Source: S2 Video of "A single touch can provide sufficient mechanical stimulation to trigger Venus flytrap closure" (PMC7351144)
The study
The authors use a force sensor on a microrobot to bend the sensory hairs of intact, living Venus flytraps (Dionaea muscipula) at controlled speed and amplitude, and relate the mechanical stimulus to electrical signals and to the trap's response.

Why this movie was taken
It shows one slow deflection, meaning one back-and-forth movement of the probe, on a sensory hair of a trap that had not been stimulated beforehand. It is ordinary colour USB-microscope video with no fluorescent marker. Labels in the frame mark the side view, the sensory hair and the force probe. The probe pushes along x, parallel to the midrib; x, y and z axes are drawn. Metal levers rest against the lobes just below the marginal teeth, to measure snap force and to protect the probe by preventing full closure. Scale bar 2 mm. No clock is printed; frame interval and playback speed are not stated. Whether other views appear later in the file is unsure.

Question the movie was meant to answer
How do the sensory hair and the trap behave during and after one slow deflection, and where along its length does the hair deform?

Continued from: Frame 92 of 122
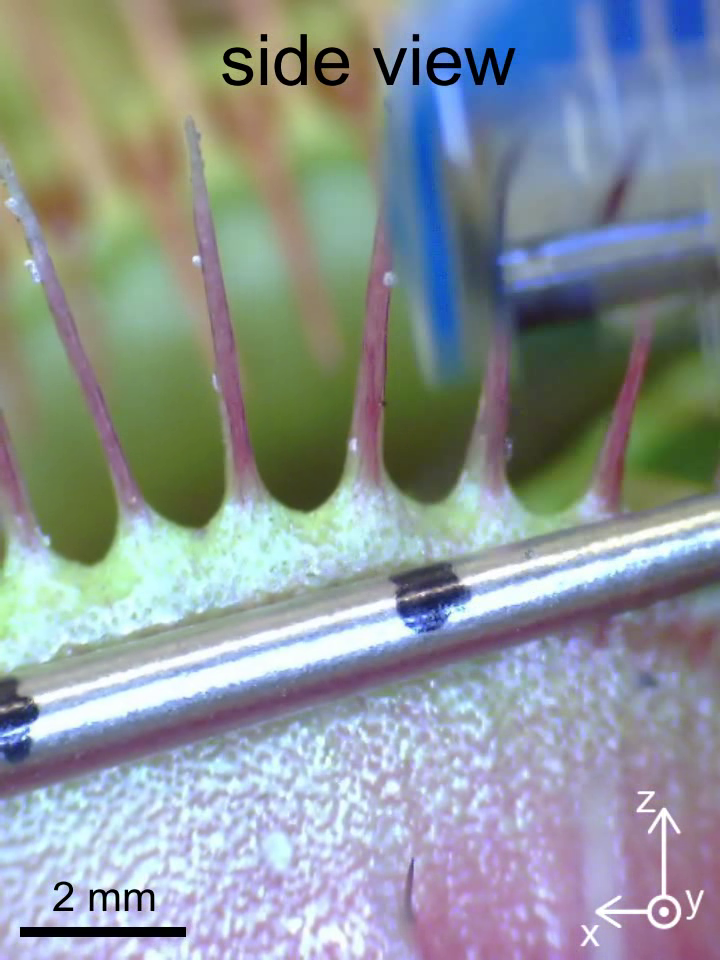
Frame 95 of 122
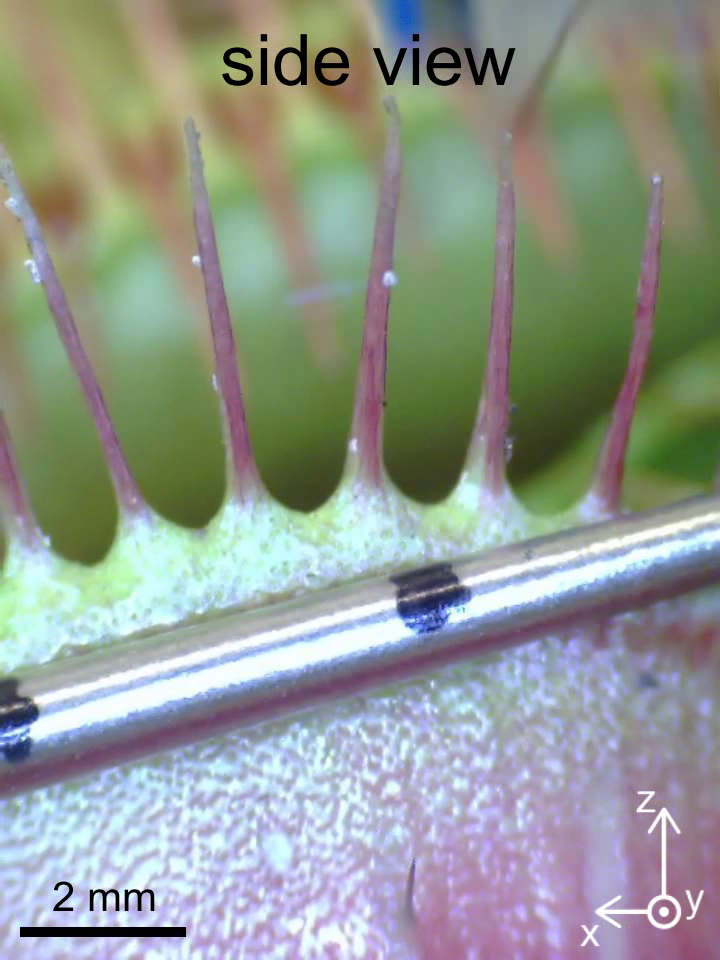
The trap keeps its leaned posture as the force sensor rises almost out of view. The sensory hair stays nearly upright and untouched, so its basal hinge is still holding it there and its sensory cells probably receive no new strain. The marginal teeth uncovered by the sensor are whole and nearly straight to their tips; the kinked dark streak above one of them lay in the sensor's own surface, so no tooth was bent.

The opposing lobe has not swung across to hide the inner epidermis, and no opposing teeth interlock with these, so this part of the trap is still open. That fits a triggered lobe pressing on the lever. Besides the lean, the epidermis and the lever have together shifted by up to roughly 0.1 mm since the bend and are still creeping, so the lobe appears to be pushing the lever rather than just resting on it. Closure runs towards the viewer, so these small shifts understate it. 'Triggered' remains an inference, and how far the lobe has closed cannot be read from this view.

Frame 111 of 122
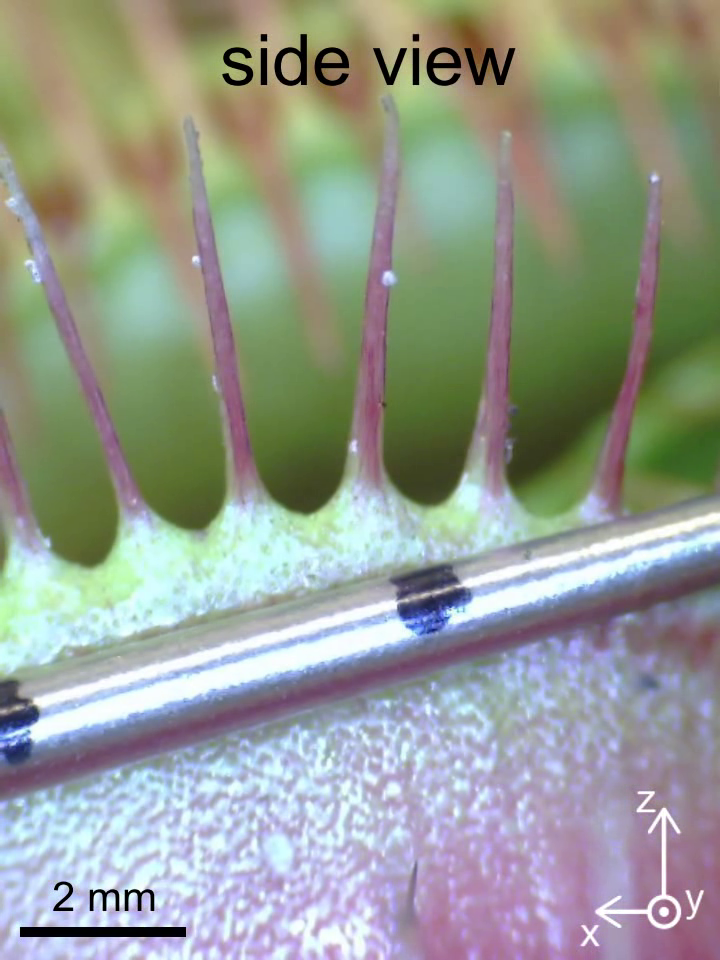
The trap, now free of the sensor, is not quite still: the inner epidermis, the lobe margin and the lever creep on together by about 0.02 mm in the direction they have followed since the bend, while the tooth tips hold their lean and the inner epidermis stays exposed. Each step is tiny, but the steps all run one way and shrink with time, and the background does not share them. The lobe is therefore probably still pressing the lever slowly aside. The sensory hair remains nearly upright on its basal hinge, and its small further shift is mostly that of the surface it stands on. With nothing touching it, its sensory cells probably receive no new stimulus.

The lobe has not sprung back either. A passive tug from the equipment should have relaxed once the equipment left; continued creep the same way fits the lobe's own closing movement better. In the companion recording of a single bend, where closure was marked after two action potentials, lobe and lever likewise moved fast at first and then crept for several seconds.

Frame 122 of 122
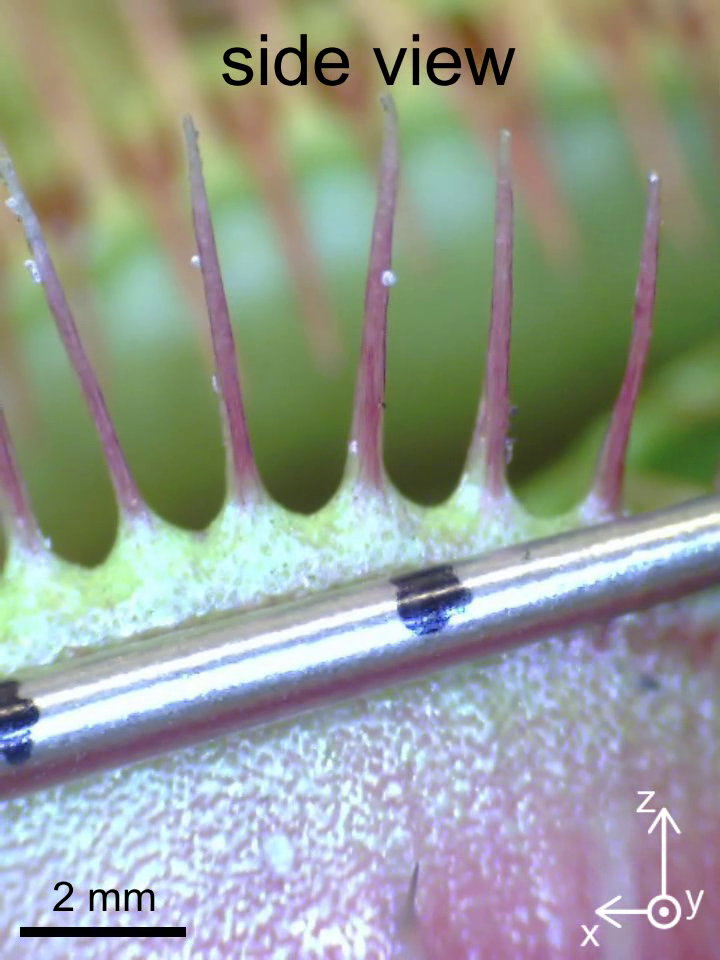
The trap ends the film in the same posture, with the last of a slowing creep and no visible return. The epidermis, margin and lever shift by only about 0.01 mm more, and the tooth tips keep their lean. The inner epidermis stays exposed, and the untouched sensory hair stands nearly upright. The film therefore shows neither a delayed snap nor a relaxation after release; the lobe is probably still pressing on a lever it has pushed about 0.1 mm.

Across the whole movie, the hair behaved as a stiff lever on an elastic, slightly viscous basal hinge, where strain on the sensory cells was probably concentrated. The lobe's response began during the slow outward bend, was quickest at first, and slowed without reversing: the teeth leaned, and the margin, epidermis and lever moved with them. A single slow deflection firing two action potentials as the hair moved remains the likeliest explanation, consistent with the two-signal rule and with the companion recording of such a bend. Showing it for this trap would require the electrical record and the lever's force trace, neither of which appears here.

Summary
The trap senses prey through stiff hairs on flexible bases. From other work, bending strains sensory cells in a basal notch; enough depolarization fires action potentials, and classically two within about 30 seconds release the snap.

With no clock, timing is by frame number only, and frames 1–31 are one held picture. The hair stood upright through frame 33. By frame 49 the probe had tipped it roughly 30 degrees about its base, by frame 65 roughly 55, and by frame 73 about 60. From frame 54, after about 0.35 mm of probe travel in contact, the marginal teeth leaned against the probe's direction, probably as the lobe began closing. The lean grew smoothly and slowed, to about 0.15 mm at a tooth tip by frame 65 and nearly 0.3 mm by frame 85. At frame 76 the hair had slipped past the probe and recoiled, in the same step in which the probe began to back up, by about 0.05 mm in all. The probe then lifted away without bending the hair again (frames 86–95).

The margin, inner epidermis and lever moved with the teeth from frames 54–58 and crept on, ever more slowly, to frame 122. The lever ended about 0.1 mm from its start, suggesting that the lobe pressed it aside. The inner epidermis was still exposed.

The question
The movie answers this partly. It answers clearly, at this resolution, where the hair deforms: frames 49 and 65 show a nearly straight shaft pivoting at its foot, so bending concentrates at the base. The notch and its cells are not resolved. After slipping free, the hair springs most of the way back at once and straightens over the next several pictures (frames 76–89).

The trap's response is less direct but consistent. Movement begins during the outward bend, runs opposite to the push, continues after the hair escapes and the probe leaves, and never reverses, while the background stays still. This supports triggering by one slow deflection. The lever blocks full closure, the closing direction points at the viewer so most of it is hidden, the controlled return stroke is lost, and no action potentials or snap force are shown. The companion recording of a single bend does show two action potentials during the outward stroke, then closure with a similar fast start and slow creep.

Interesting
1. The visible teeth look about 6% longer at frame 122 than at frame 1, while their bases drop slightly. The lobe probably rotated as it closed towards the viewer. Confidence is moderate: a still background argues against camera movement, but perspective could contribute. Two-camera tracking alongside lever force would test it.

2. The hair tip ends about 0.35 mm from its starting position, or nearly 0.2 mm relative to the nearby epidermis, and the hair looks about 20% shorter. Lobe rotation could explain this, or the hinge may keep some bend, which might alter sensitivity to the next touch. Confidence in the shift is good, but low in its cause. Hair angle could be tracked against nearby epidermal landmarks for minutes, then the hair retested.

3. The lobe's movement started part-way through the bend and slowed without a second step when the hair slipped. The decision to close was probably made during the stroke, and the recoil added no visible movement, although in the companion recording the slip coincides with a further electrical signal. Confidence is moderate. Synchronized surface-potential and force recording, with bends stopped at different amplitudes and speeds, would test it.

